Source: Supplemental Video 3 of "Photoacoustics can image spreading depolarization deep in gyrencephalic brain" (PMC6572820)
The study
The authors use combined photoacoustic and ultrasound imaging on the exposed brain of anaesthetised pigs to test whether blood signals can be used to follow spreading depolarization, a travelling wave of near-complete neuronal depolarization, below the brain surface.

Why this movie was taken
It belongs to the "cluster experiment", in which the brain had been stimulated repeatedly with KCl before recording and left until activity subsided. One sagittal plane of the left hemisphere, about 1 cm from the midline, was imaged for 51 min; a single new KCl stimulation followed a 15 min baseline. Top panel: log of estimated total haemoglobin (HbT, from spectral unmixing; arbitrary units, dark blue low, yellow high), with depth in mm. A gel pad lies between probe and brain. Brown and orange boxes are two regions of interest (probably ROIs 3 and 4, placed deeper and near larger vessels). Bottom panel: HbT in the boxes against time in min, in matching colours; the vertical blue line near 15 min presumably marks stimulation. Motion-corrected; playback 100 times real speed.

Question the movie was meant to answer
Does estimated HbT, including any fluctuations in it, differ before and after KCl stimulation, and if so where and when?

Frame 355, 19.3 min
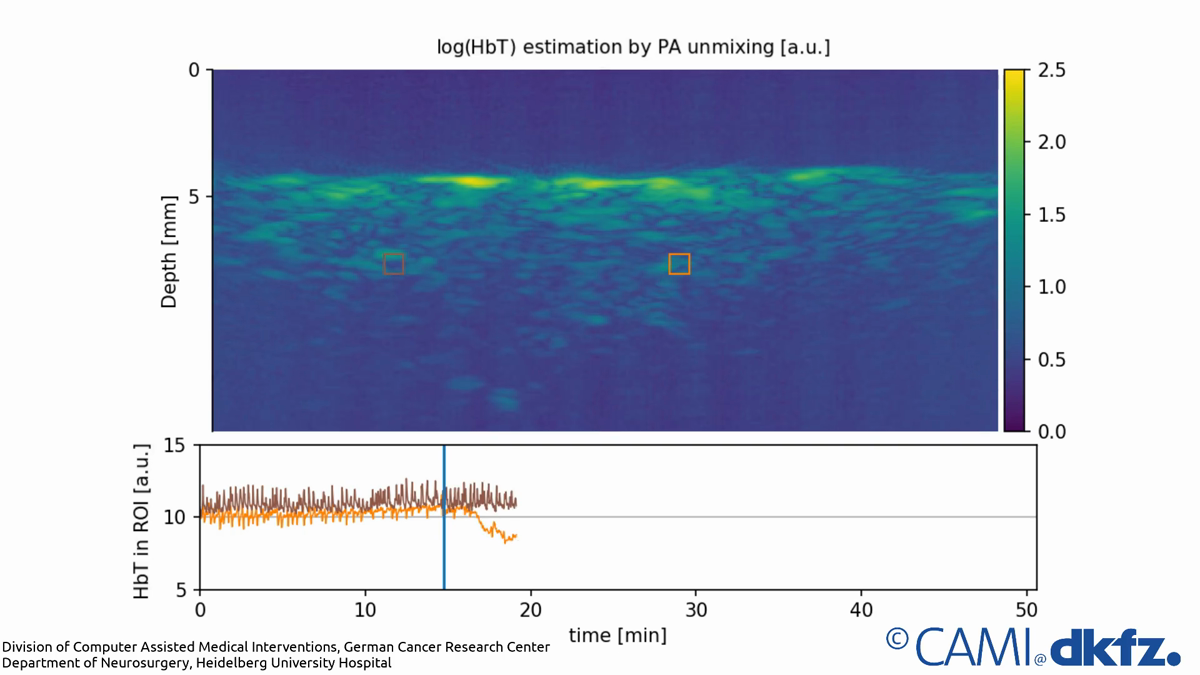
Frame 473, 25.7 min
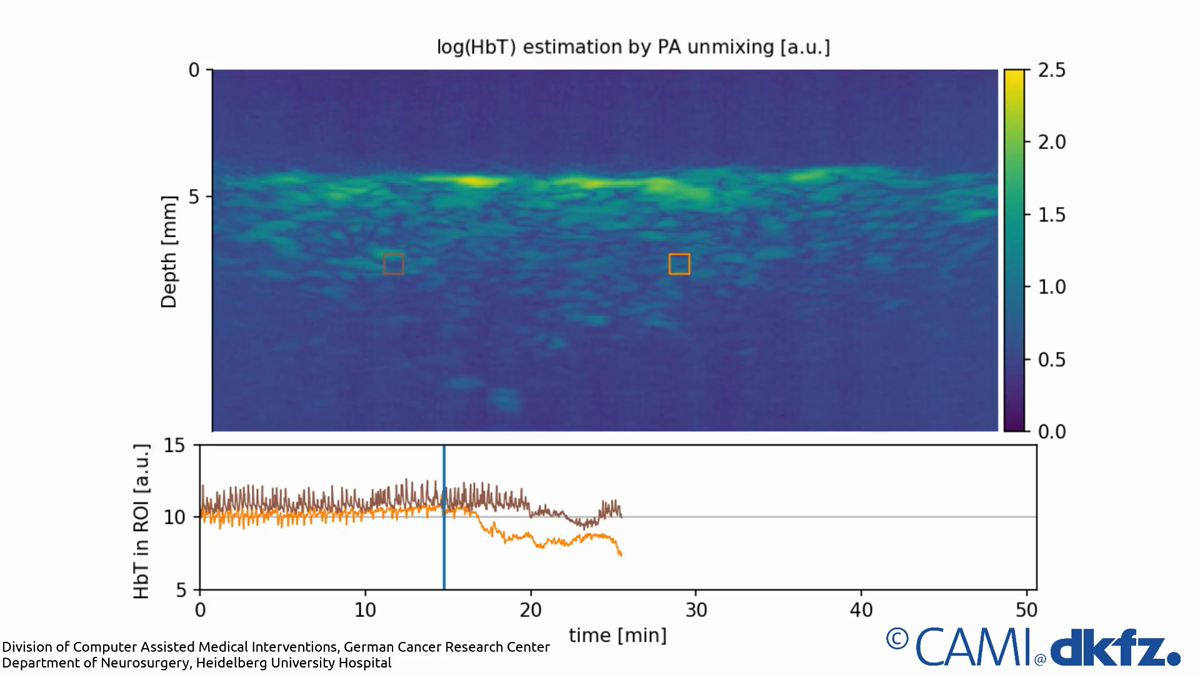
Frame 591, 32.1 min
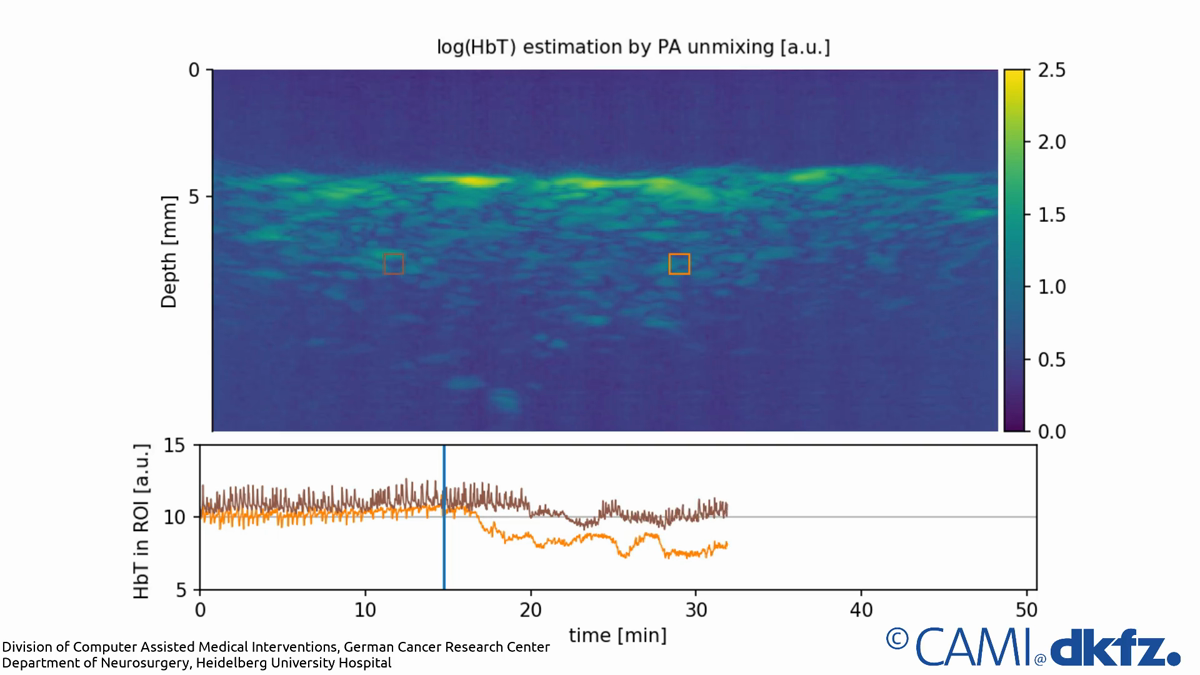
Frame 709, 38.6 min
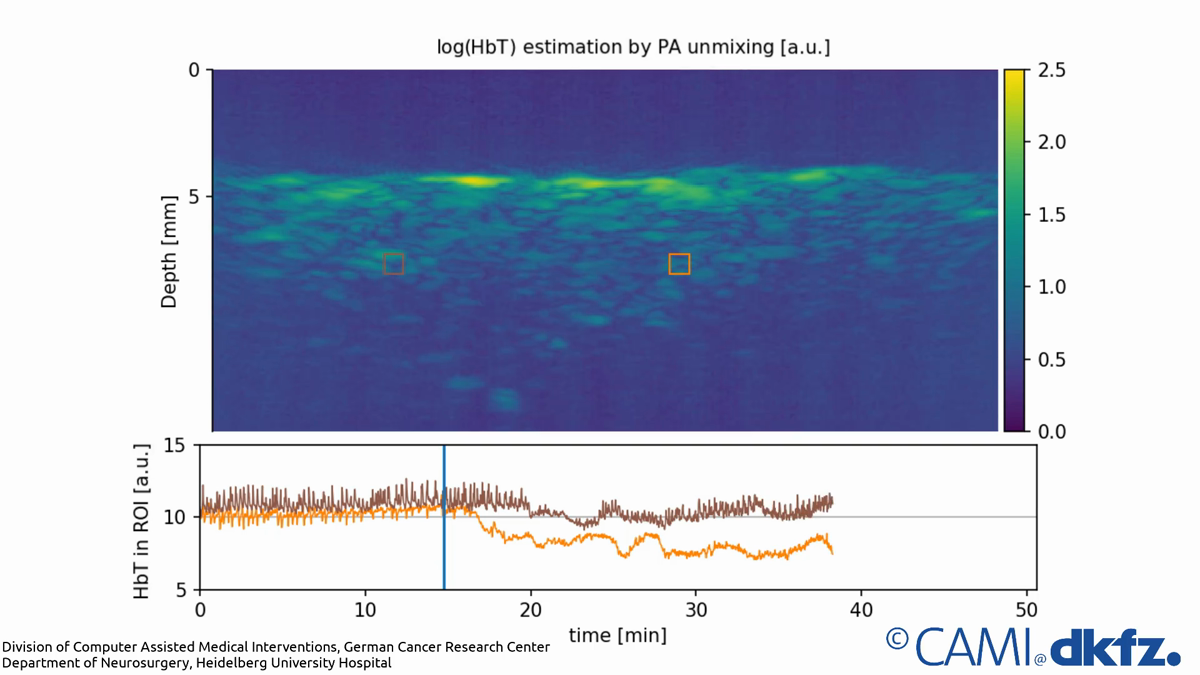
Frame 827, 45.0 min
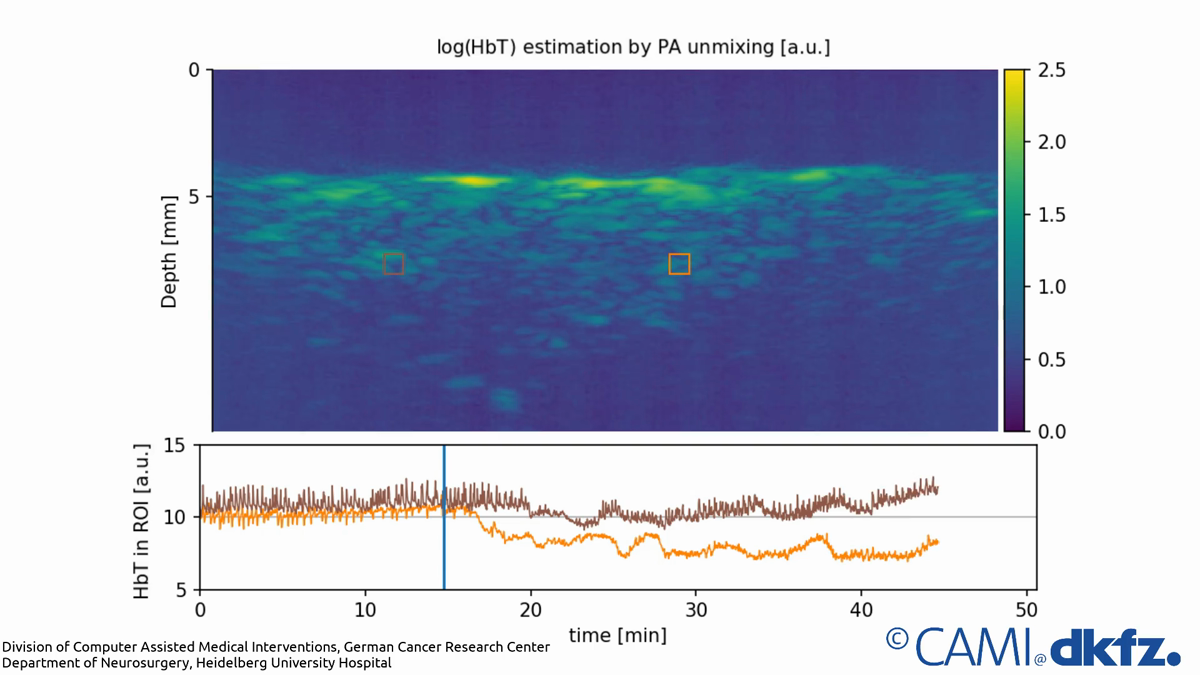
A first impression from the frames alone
Blood is redistributed patch by patch while the tissue total hardly changes. The frames show fine vessel texture changing around both boxes after KCl and not returning to its early form, with no broad brightening or dimming. The notes measure a change of 2% or less in the typical patch, while about a fifth of box-sized patches gain or lose over 15%, in an order running from the orange to the brown side. Gains and losses that nearly cancel are not what uniform constriction or dilation would produce. Neighbouring vessel segments may exchange blood, or cell swelling, known to accompany depolarization, may shift vessels slightly through the imaging plane. If swelling is the cause, loss of pattern similarity could be a more sensitive marker of the wave than mean HbT.

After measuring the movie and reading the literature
Blood-signal pattern changes after depolarization waves
In one recording from one pig, the fine pattern of the blood signal usually changed soon after a local oxygen dip of a travelling depolarization wave (118 of 152 local dips) and did not recover, while the overall blood signal changed by only 1-3%; whether blood moved or swelling shifted the vessels in the image is untested.

The two tests that would decide this cannot be run: the ultrasound frames are not released as a movie, and there is no unstimulated recording of equal length. The cause therefore stays open.

What is seen is one plane of one pig brain. Tissue HbT fell 2-3% after KCl, while individual patches rose or fell in nearly equal numbers: 15.8% of 234 blocks had changed by more than 15% at 20-23 min, and 30.3% at the end, against 1.7% late in the baseline.

Part of this speaks against a KCl effect. The pattern was creeping before stimulation, and that creep, continued linearly, would affect more patches late on than were observed (20% and 29% predicted, 15% and 21% seen). Only the early step exceeds it, 7.7% against 0.4%. The needle, which enters the imaging plane beneath the probe, probably explains a lasting change on the left at 15 min.

The step is real: in 28 of 28 strips the first wave cost more similarity than any equal-lag baseline comparison, and in 0 of 28 was half regained. It is tied to the wave in time. Half-change followed the local oxygen minimum in 23 of 28 strips, coincided in 2 and preceded it in 3. Over all waves, change was raised in the following minute in 118 of 152 local dips, against 30-34 of about 145 when tested 1.5-2 min too early. The link holds on the left arm (79 of 91), is weak on the right (23 of 36) and fails there late (2 of 8). First-wave spatial order is not secure: 5 of 27 shifted controls do as well. For later waves none of 55 does over the whole period, one in the second half.

Why it changes is inference. Swelling that moves small vessels through the slice, plus warp error, is my preference at 55%. The brain outline rises slightly, but by less than one native pixel and not everywhere, and in-plane shift explains only 8%. Vessel-specific volume change remains at 30%; rat Doppler work, the nearest paper I opened, shows single arterioles and venules responding differently. Exchange of blood between neighbouring segments has no support here beyond balanced totals.

The source paper plots unequal ROI traces, calls amplitude differences likely artefacts and links slow HbT shifts to swelling, but does not analyse pattern. In Video 1 the outline changes, but from before or with the needle and without travelling order, although the same mask measure detects the step in Video 2. So there is no independent repeat.

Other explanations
(1) True vessel-specific blood volume change, about 30%. For: timed to sO2 dips; orange ROI falls about 20% and oscillates with later waves; single arterioles and venules differ in rat. Against: near-cancellation, no clear hyperaemia in the tissue mean, uniform gain explains 2% (this does not exclude vessel-by-vessel gains). Needed test: HbT change with an unchanged ultrasound pattern; cannot be run. Blood exchange between neighbours is wholly untested.
(2) Probe/gel settling or needle, about 10%: can account for the size of the late patch fraction and for the left change at 15 min; does not account for the step in 28 of 28 strips or the dip-locked timing.
(3) sO2 cross-talk or fluence change, about 5%: authors name fluence. Timing to sO2 dips is what cross-talk would give transiently; against it, no recovery in 0 of 28 strips.
(4) Noise or compression: not the main cause, by the baseline null.

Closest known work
Nearest opened: PMC9714680 (passages), KCl depolarization in rats by ultrafast Doppler. Same: depth-resolved blood volume, arterioles and venules differ, no return to baseline within an hour. Differs: coherent mean changes (-9.5%, +31.8%, -8.0%), no pattern measure.
PMC6572820 (opened, source): same data, swelling and fluence caveats, ROI traces; no pattern measure.
PMC9110749 (opened in passages): photoacoustic microscopy of stroke-induced waves in mouse; surface constriction and hypoxia.
Abstracts only, not opened: PMC6305551 (tissue displacement from swelling in slices), PMC8536653 (neuronal swelling), PMC6505056 (photoacoustic speckle).
Left as new: only the measurement that the photoacoustic pattern changes after local oxygen dips without recovering while the mean barely moves. Ten open-access searches found no such report, which is not proof of absence.

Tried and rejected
Smooth registration raised similarity only 0.920 to 0.928 at 20-22 min, though a synthetic warp was recovered at r 0.998. Finer warps overfit: mirrored images also rose to about 0.63. Apparent alternating strip velocities can be mimicked by stationary brightness change, so they are not used. Fixed-threshold edge replaced by a locally scaled one. The parametric p of 0.0002 for first-wave timing was dropped because strips are not independent. Raw correlation of sO2 level with change rate near zero lag was weak (-0.07); the rate of sO2 change and post-dip counts are used instead, a choice made after seeing this. Inner brown-ROI mean (about 6.8) is below the plotted 10.8; box borders were excluded and a bright vessel probably lies on the edge.

